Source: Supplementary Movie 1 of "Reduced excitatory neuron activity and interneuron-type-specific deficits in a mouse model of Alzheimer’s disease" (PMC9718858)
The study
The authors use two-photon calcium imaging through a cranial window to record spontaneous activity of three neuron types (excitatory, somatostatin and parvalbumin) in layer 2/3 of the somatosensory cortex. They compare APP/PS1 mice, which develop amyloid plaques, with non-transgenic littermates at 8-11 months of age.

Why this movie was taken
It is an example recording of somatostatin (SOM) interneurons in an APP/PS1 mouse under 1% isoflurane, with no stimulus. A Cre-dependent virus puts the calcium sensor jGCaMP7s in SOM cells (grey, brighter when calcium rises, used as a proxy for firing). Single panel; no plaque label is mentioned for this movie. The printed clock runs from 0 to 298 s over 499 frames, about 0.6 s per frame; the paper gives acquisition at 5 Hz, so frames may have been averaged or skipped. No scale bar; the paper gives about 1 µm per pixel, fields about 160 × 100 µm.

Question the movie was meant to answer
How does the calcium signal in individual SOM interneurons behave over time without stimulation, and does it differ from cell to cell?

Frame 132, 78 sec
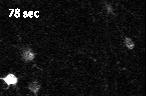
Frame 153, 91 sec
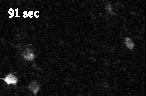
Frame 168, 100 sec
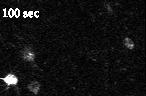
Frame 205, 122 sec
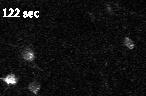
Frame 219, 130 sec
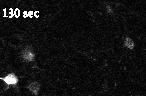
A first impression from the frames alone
Edge structure, connecting process and distant cell light up together at some events and separately at others. Seen: at about 93 s the distant soma, the edge structure and a straight thin process between them brighten in the same frame, and similar joint activity occurs near 281 and 288 to 289 s. At about 84 to 88 s the edge structure and process brighten without the distant soma, and at 237 to 240 s the distant soma brightens without them. Inference: the simplest reading is a second SOM cell mostly outside the focal plane that sometimes fires with the distant cell through common input or gap junctions. Alternatively, the process and edge structure belong to the distant cell's own dendritic tree, in which case the movie shows both a dendrite-restricted calcium event and somatic bursts that fail to invade the dendrite. The second possibility would be more unusual.

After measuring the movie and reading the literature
Two neighbouring inhibitory neurons sometimes fire together
In one recording from an anaesthetised Alzheimer's-model mouse, an inhibitory nerve cell and a branched structure about 35-40 micrometres away lit up together at 6 of the cell's 10 bursts, far above chance, but each also lit up alone, and the fibre between them follows the branched structure and runs past the cell, so they are most likely two separate cells.

Identity cannot be proved without a z-stack or cell fill, and the cause of joint firing cannot be tested at 0.6 s per frame. What follows concerns one pair in one recording, picked because it looked joint.

The description is right. At about 93 s the distant soma, the edge structure and the fibre between them brighten together, and again near 281 and 289 s. Soma and edge structure are also joint at about 39, 51 and 63 s, which the reader missed. In all, 6 of 10 soma onsets fall within one frame of an edge onset; 0.7 is expected and none of 479 time shifts matched it. A stricter detector found fewer coincidences and lost significance at its highest threshold. Each also acts alone: 4 of 10 soma onsets, including 237-240 s, and 6 of 12 edge onsets, including 84-88 s. The soma does not shift, and three other somatostatin (SOM) cells are uncorrelated with the pair, so focus or gain is unlikely.

Whose fibre is it? In 345 frames with the soma quiet, the diagonal fibre, a vertical fibre and a third streak all follow the edge structure (r 0.52, 0.57, 0.34). So does a strip just left of the soma (0.39), while the soma core (-0.01) and a mirror strip on its right (-0.01) do not. The fibre therefore runs past the soma. When only the soma fires, no fibre lights up. I infer a second cell, largely outside the plane or frame. Against this, a small soma link remains in the fibre once edge activity is removed (0.175), mostly from the 93 s event (0.093 without it, p = 0.058). Dendritic events within a single cell are thus unlikely but not excluded.

Why together? Shared network input is plausible but weakly supported. Background brightening is larger on average at joint events, but clear in only 3 of 6, and the difference from edge-only events is not significant (p = 0.07). Removing background lowers the soma-edge correlation from 0.30 to 0.15-0.21 without abolishing it. Electrical coupling, known for SOM cells, remains open.

The paper already plots this soma: all ten peaks of Supplementary Fig. 1a match my onsets by eye. It pools SOM pair correlations. The edge structure and fibre are not plotted in the figures I viewed. Nearby SST cells correlated at about 0.3, among others that ignore their neighbours, are already described in visual cortex (PMC6557841). What is left is one more example, in a different mouse and area.

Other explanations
1. Edge structure and process are the distant cell's own dendrite, with dendrite-only events and bursts that fail to invade: about 6%. For: the process reaches the soma's margin; 6 of 10 soma onsets coincide with edge onsets; a small soma link remains in the process. Against: the fibre continues past the soma while the soma core stays uncorrelated, the edge structure has other branches that follow it, and soma-only events show no dendrite. Not excluded without anatomy.
2. Two cells, electrical coupling as main cause of joint events: about 25%. For: 4 same-frame onsets; residual correlation after background removal; SOM cells form electrical synapses (stated in PMC5601977). Against: 4 of 10 soma and 6 of 12 edge onsets are alone. Cannot be tested at 0.6 s per frame.
3. Two cells, direct or indirect shared synaptic input private to the pair: about 15%, not separable from 2.
4. Chance: about 1%. No shift matched, but the pair was picked because it looked joint and is one of 10 possible pairs measured.
5. Focus, gain or compression artefact: about 3%. Stable centroid and separable events.
6. Light spread between regions: cannot make the soma rises, since the soma is flat in edge-only events; may add to the lower process at 93 s.

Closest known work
PMC6557841 (opened), nearest: L2/3 SST cells in mouse V1, two-photon calcium imaging. 107 of 184 active cells were correlated with SST neighbours (median r 0.32, clustered, falling beyond 100 µm); 77 of 184 were active but uncorrelated. Patch recordings under isoflurane or urethane found network-coupled and uncoupled SST cells. Same: one nearby pair with r about 0.3 among active cells that ignore it. Differs: healthy V1, calcium imaging in awake mice, somata. What is left as new: only the individual example in APP/PS1 S1.
PMC9718858 (source, opened): this soma's trace and pooled SOM pair correlations; not the edge structure or pair.
PMC5601977 (opened): commentary citing slice evidence that SOM cells couple electrically; no in vivo pair.
PMC9640570 (abstract only): local dendritic spikes in hippocampal PV cells in vivo; bears only on rival 1.
PMC5519560 (abstract only): neuropil fluctuations coherent across cortex; bears on shared background.

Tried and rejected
- Strict peak detection: 3 coincidences at z > 4, not significant at z > 5. I then used a before/after step detector, chosen after seeing this, because edge events are slower; its result (6 of 10) may be somewhat favoured by that choice.
- Does the process follow the soma more in joint events? Process/edge gain 0.19-0.47 joint, 0.21-0.42 edge-only, except 1.08 near frame 484 with a raised baseline. Inconclusive; partial correlation leaves a small soma link.
- My first draft said the background brightens at joint events in general: narrowed, since it clearly does so in 3 of 6 and joint versus edge-only is not significant.
- Motion or focus as cause: no consistent shift.
- Movie 2 as negative control: fails, all PV pairs correlate.

